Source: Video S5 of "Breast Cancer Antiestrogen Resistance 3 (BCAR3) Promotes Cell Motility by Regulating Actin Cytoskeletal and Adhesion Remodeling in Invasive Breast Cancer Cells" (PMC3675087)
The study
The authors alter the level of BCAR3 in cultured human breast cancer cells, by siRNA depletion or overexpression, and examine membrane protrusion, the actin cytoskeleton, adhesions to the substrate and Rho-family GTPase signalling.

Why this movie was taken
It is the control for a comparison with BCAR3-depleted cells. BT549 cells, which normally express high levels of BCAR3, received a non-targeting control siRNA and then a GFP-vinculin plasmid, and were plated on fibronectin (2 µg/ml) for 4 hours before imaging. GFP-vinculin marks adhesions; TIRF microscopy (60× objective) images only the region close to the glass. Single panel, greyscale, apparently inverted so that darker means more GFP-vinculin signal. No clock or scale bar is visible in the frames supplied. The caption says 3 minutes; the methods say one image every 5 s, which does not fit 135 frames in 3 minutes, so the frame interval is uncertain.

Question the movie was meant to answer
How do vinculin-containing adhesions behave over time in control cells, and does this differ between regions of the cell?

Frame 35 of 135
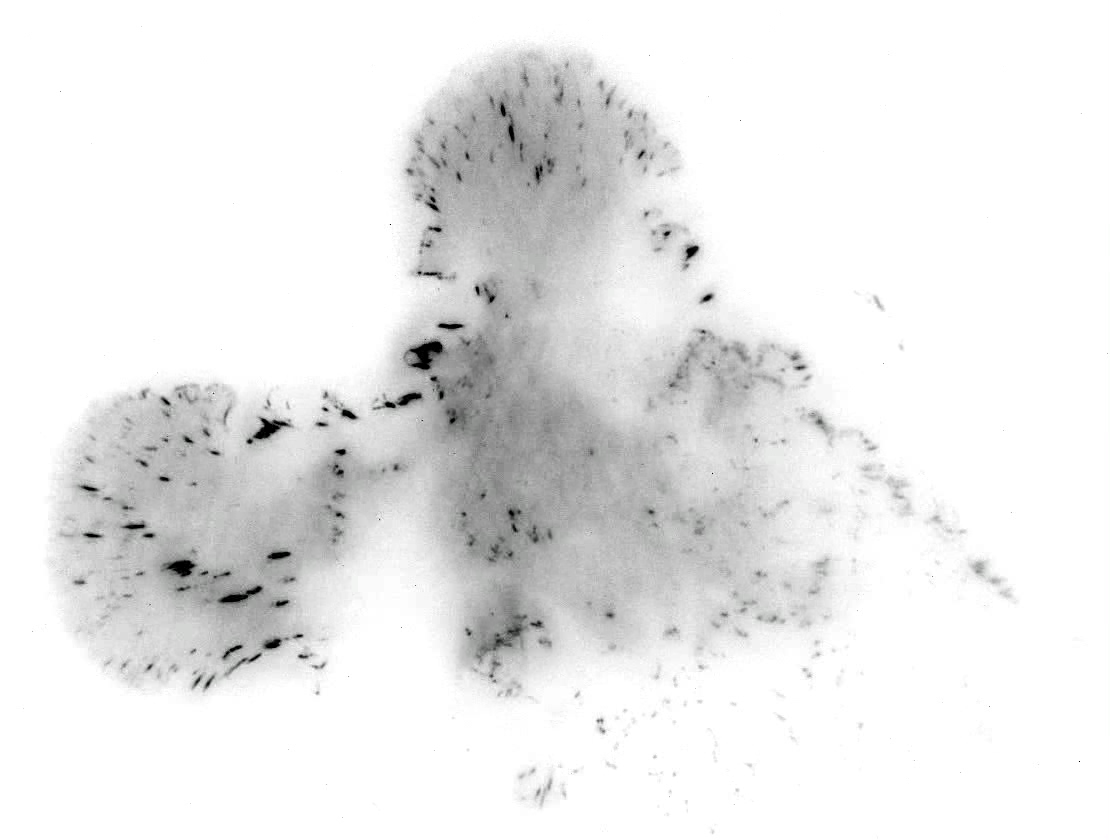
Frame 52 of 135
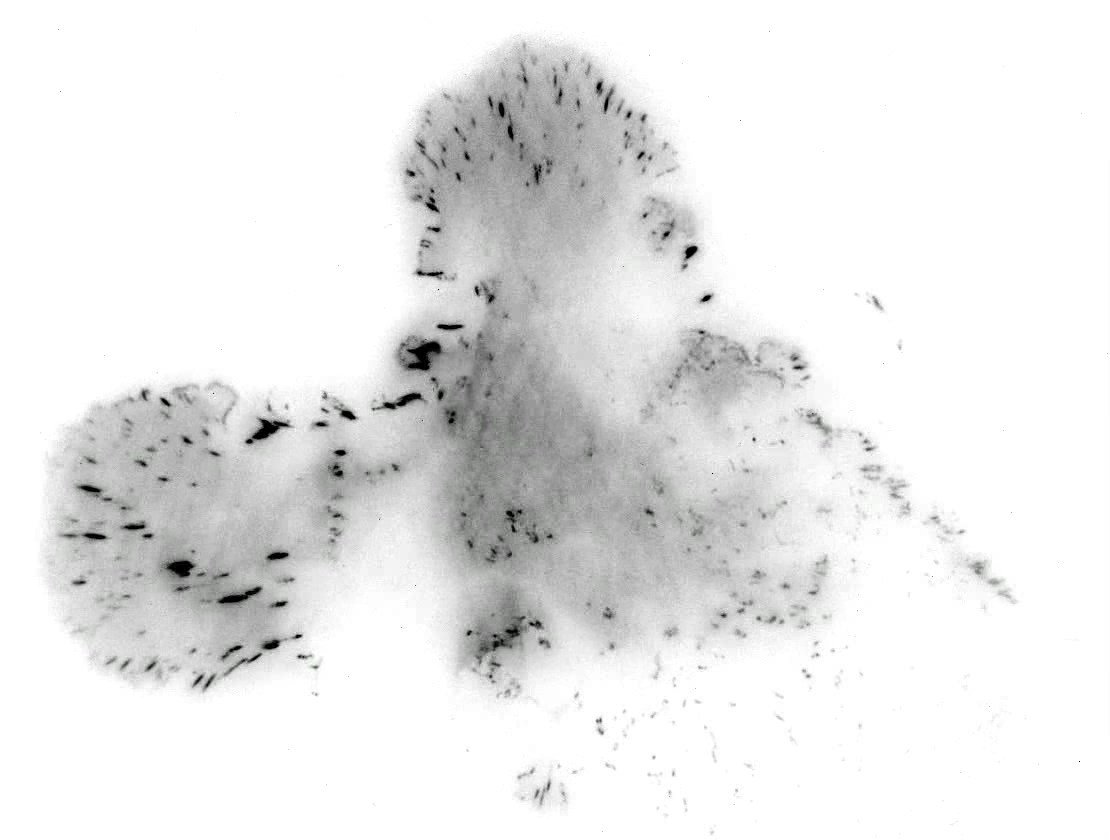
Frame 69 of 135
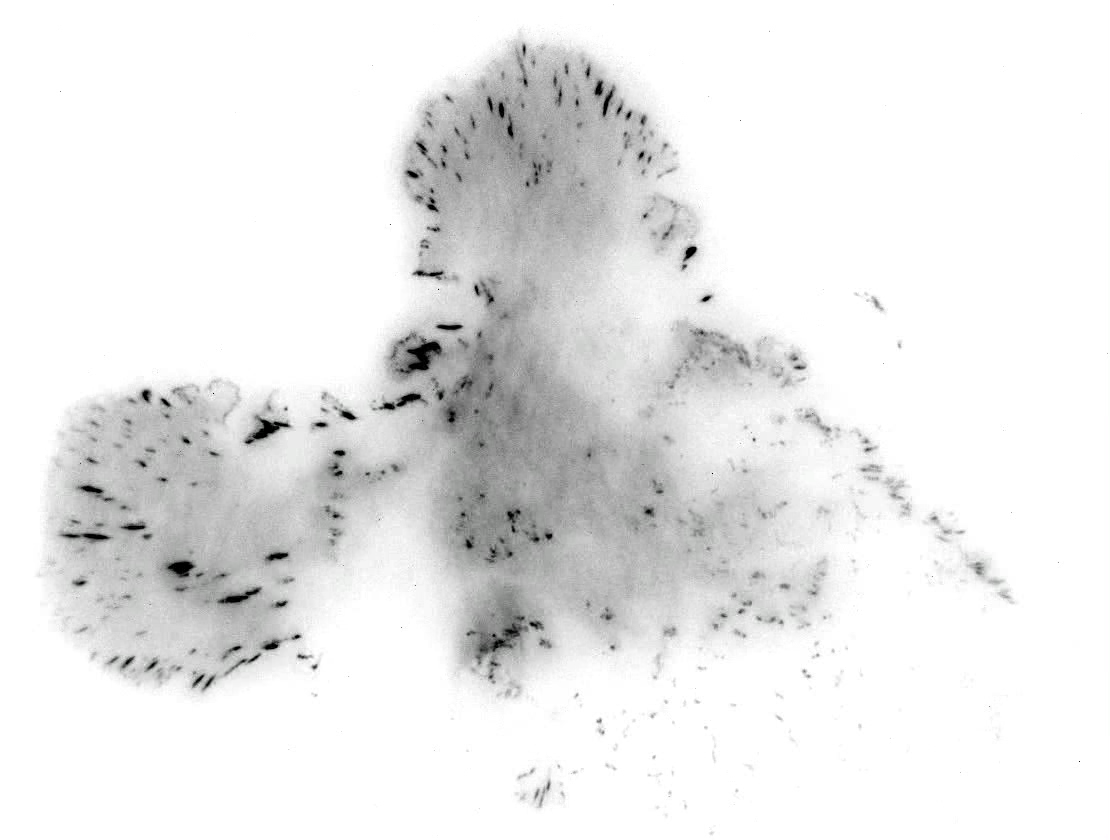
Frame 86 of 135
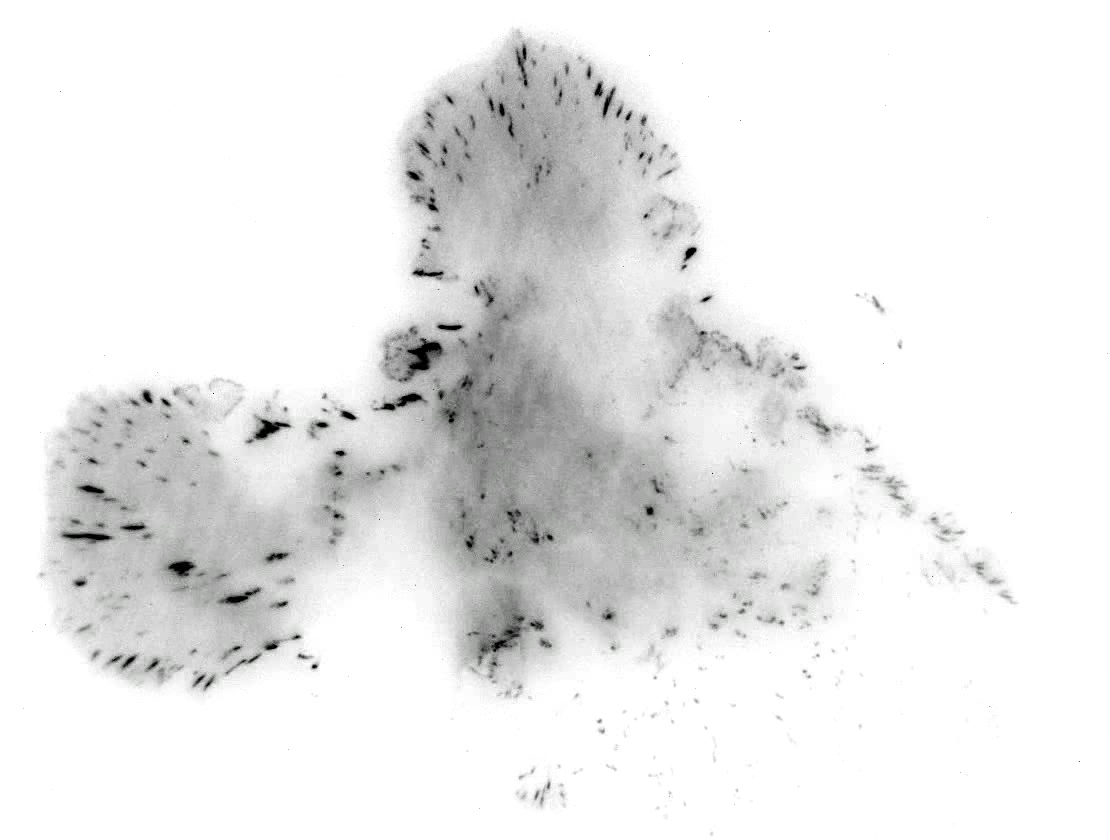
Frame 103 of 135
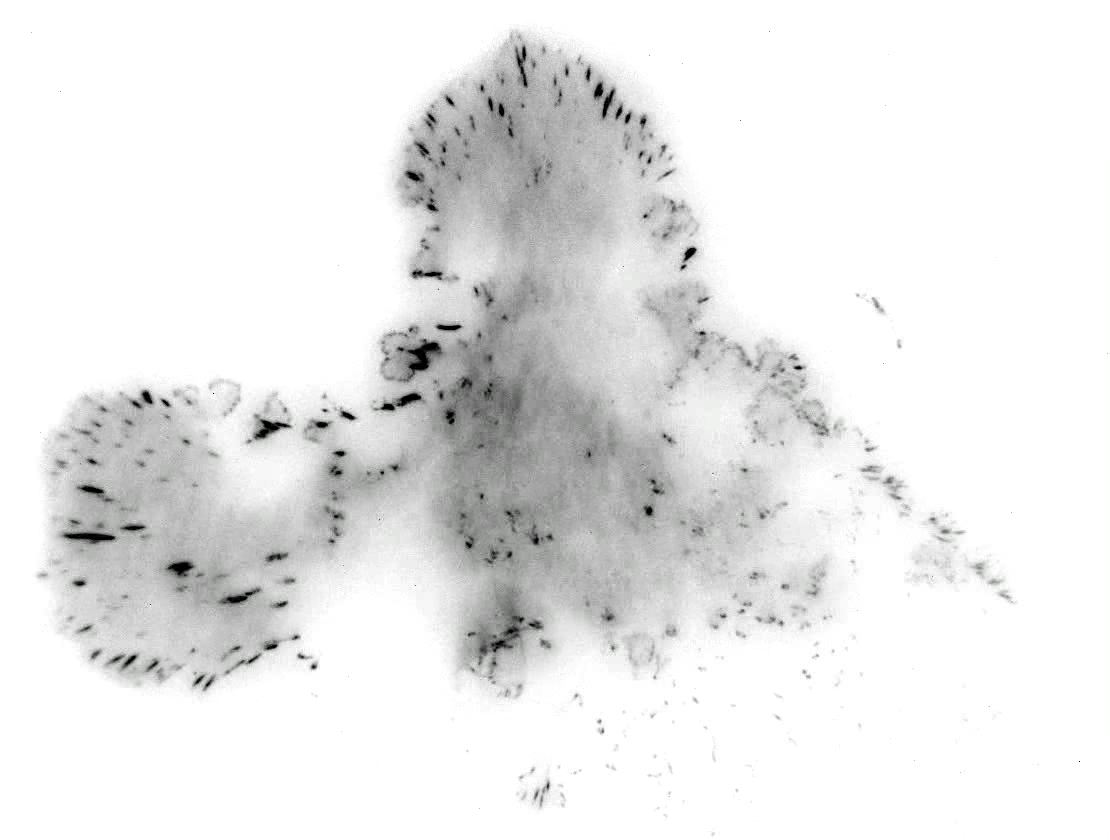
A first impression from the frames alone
A fan becomes a vinculin-rimmed closed outline, isolated from the lobe that produced it. Seen: a thin fan opens at the side-lobe corner by about frames 31-50, joined to the lobe's diffuse GFP-vinculin. As the diffuse signal behind it clears (about 73-104), the fan persists as a small, nearly closed faint ring whose rim also appears on the cell-facing side; it lasts to the end. The notes treat fans mainly as outward extensions. Known: a lamellipodium has a leading edge and is continuous with the cell behind it. Inference: a rim on all sides looks more like a bounded footprint of ventral membrane or a settled bleb on the glass, with the connecting membrane arched above the TIRF field. Vinculin would then mark the perimeter of a contact patch rather than only an advancing edge.

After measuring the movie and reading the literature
Open vinculin hook, and patches spreading inward
The small outline at the edge of this cancer cell is an open hook rather than a closed ring, and in the same single cell three of six such patches spread inward, two of them over ground where the cell's underside has probably lifted off the glass.

What went against the finding comes first. The corner fan does not become a closed ring. Over about 100 degrees facing the lobe there is no rim; signal falls smoothly as the lobe corner dims, and at frames 97-132 a flood fill leaks out. The lower-right limb curls back beside the concave margin, so small stills look closed.

The fan itself is real. It opens outward at frames 24-31, reaches full extent by about frame 56 and stands still to the end, carrying a vinculin line on its top and right. The diffuse signal behind it does vanish while the lobe centre stays steady, so bleaching or focus is unlikely. The simplest reading is a stalled lamellipodium-like sheet. The source paper's Fig. 1 and Video S1 show rounded outward protrusions in another control cell. Whether the ground beneath the corner is lifted cell or bare glass is undecided: its light is within outside glow.

Six patches were compared, all in one cell. Two close late, at the concave-margin plaque and neck plaque, each partly completed by the plaque. Three move inward: a loop beside a margin adhesion, a right patch and a shoulder sheet. I then ran two missing tests. An inward-facing ridge is present on the right patch (4 of 5 lines) and the loop (2 of 4), but not at the shoulder tip, whose bright lines lie along its sides. Ground ahead of the shoulder and right patch is brighter than open-field glow at equal distance; the loop is undecided, and the result weakens with a higher threshold. Only the right patch passes everything: 1 of 6.

So a vinculin line facing the cell can be an advancing front pointed inward, and need not be a resting footprint's perimeter. That much is seen in the right patch. That it travels beneath lifted cell, and by lamellipodial actin, is inferred; scatter from several sides, white clipping and the lack of actin, membrane and interference channels leave it open. The shoulder may be a ventral wave instead. The only other TIRF movie, of a BCAR3-depleted cell, shows no such patches; one cell cannot link this to BCAR3.

The source paper uses the movie for adhesion turnover; Fig. 4C shows faint outlines but no comment was found. The nearest work opened is on adhesive ventral actin waves, then ventral rosettes in breast cancer cells. What may be new is edge-rooted patches spreading inward. I rate this a new case of a known kind, modest until an actin plus interference-reflection movie is made.

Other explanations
1. First reader's footprint rimmed on all sides: at the corner, against, rimless gap, ~10%. For, 2 of 6 outlines do close, but with a plaque completing them; ~40% for those two.
2. Settled bleb: for, rounded outline. Against, growth over some 30 frames (about 2.7 min at 5 s), lobed fronts, no retraction cycle. ~7%.
3. Ventral adhesive actin wave: for, inward travel, shoulder has no leading ridge and fades centrally. Against, edge-rooted, filled, right patch and corner persist. ~35% for the shoulder, ~15% others.
4. Podosome/invadosome rosette: for, vinculin outlines in a breast cancer line. Against, thin lines bounding broad sheets, no dotted cores visible. ~5%.
5. Optical change (focus, bleaching): against, lobe interior 61-66 throughout while the corner falls about eightfold. <5%.
6. Cleared ground is cell-free (hole or retracted edge), inward patches then being ordinary protrusions: against, ground brighter than outside glow at shoulder, right patch and concave zone (6-10 at 30-60 px vs 99th percentile 0). For, loop and corner ground undecided, multi-side scatter uncontrolled. ~25-30%.

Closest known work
Nearest: PMC3206032 (passages opened), adhesive F-actin waves in U2OS, B16-F10 and fibroblasts: vinculin follows ventral actin waves, and IRM shows membrane coming closer to the substrate. Same: vinculin-bearing front moving on the ventral side. Differs: random ventral origin, mean lifetime 6.9 min, actin seen directly. Left as new here: origin beside edge adhesions, a filled patch persisting behind an inward front, beside ground that dims; one cell, no actin.
PMC4370635 (passages opened): ventral rosettes in MDA-MB-231, vinculin-associated, expanding and merging with the edge. Same: expanding ventral outlines in breast cancer cells. Differs: start inside and go outward.
PMC4320108 (passages opened): local lamellipodia in endothelium; cites Martinelli et al. on ventral lamellipodia closing pores (not opened). Differs: endothelium, no vinculin rim in passages read.
PMC8266394 (passages opened): Cas-BCAR3 promotes lamellipodia; this geometry not in passages read.

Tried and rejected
Angular prominence as a closure test: interior controls score 0.26-0.49, so not used alone. Flood-fill closure: positive on plaque fan and neck loop, confounded early by lobe signal, and negative or near zero late on right patch and mostly on loop (12.5 at frame 124 only) because outlines are broken. Threshold tracking of the right patch caught a static adhesion at ~52 px. Steepest-fall tracking fails on some shoulder lines, jumping between borders. Glow control depends on threshold. Gain 2 blanked faint rims.

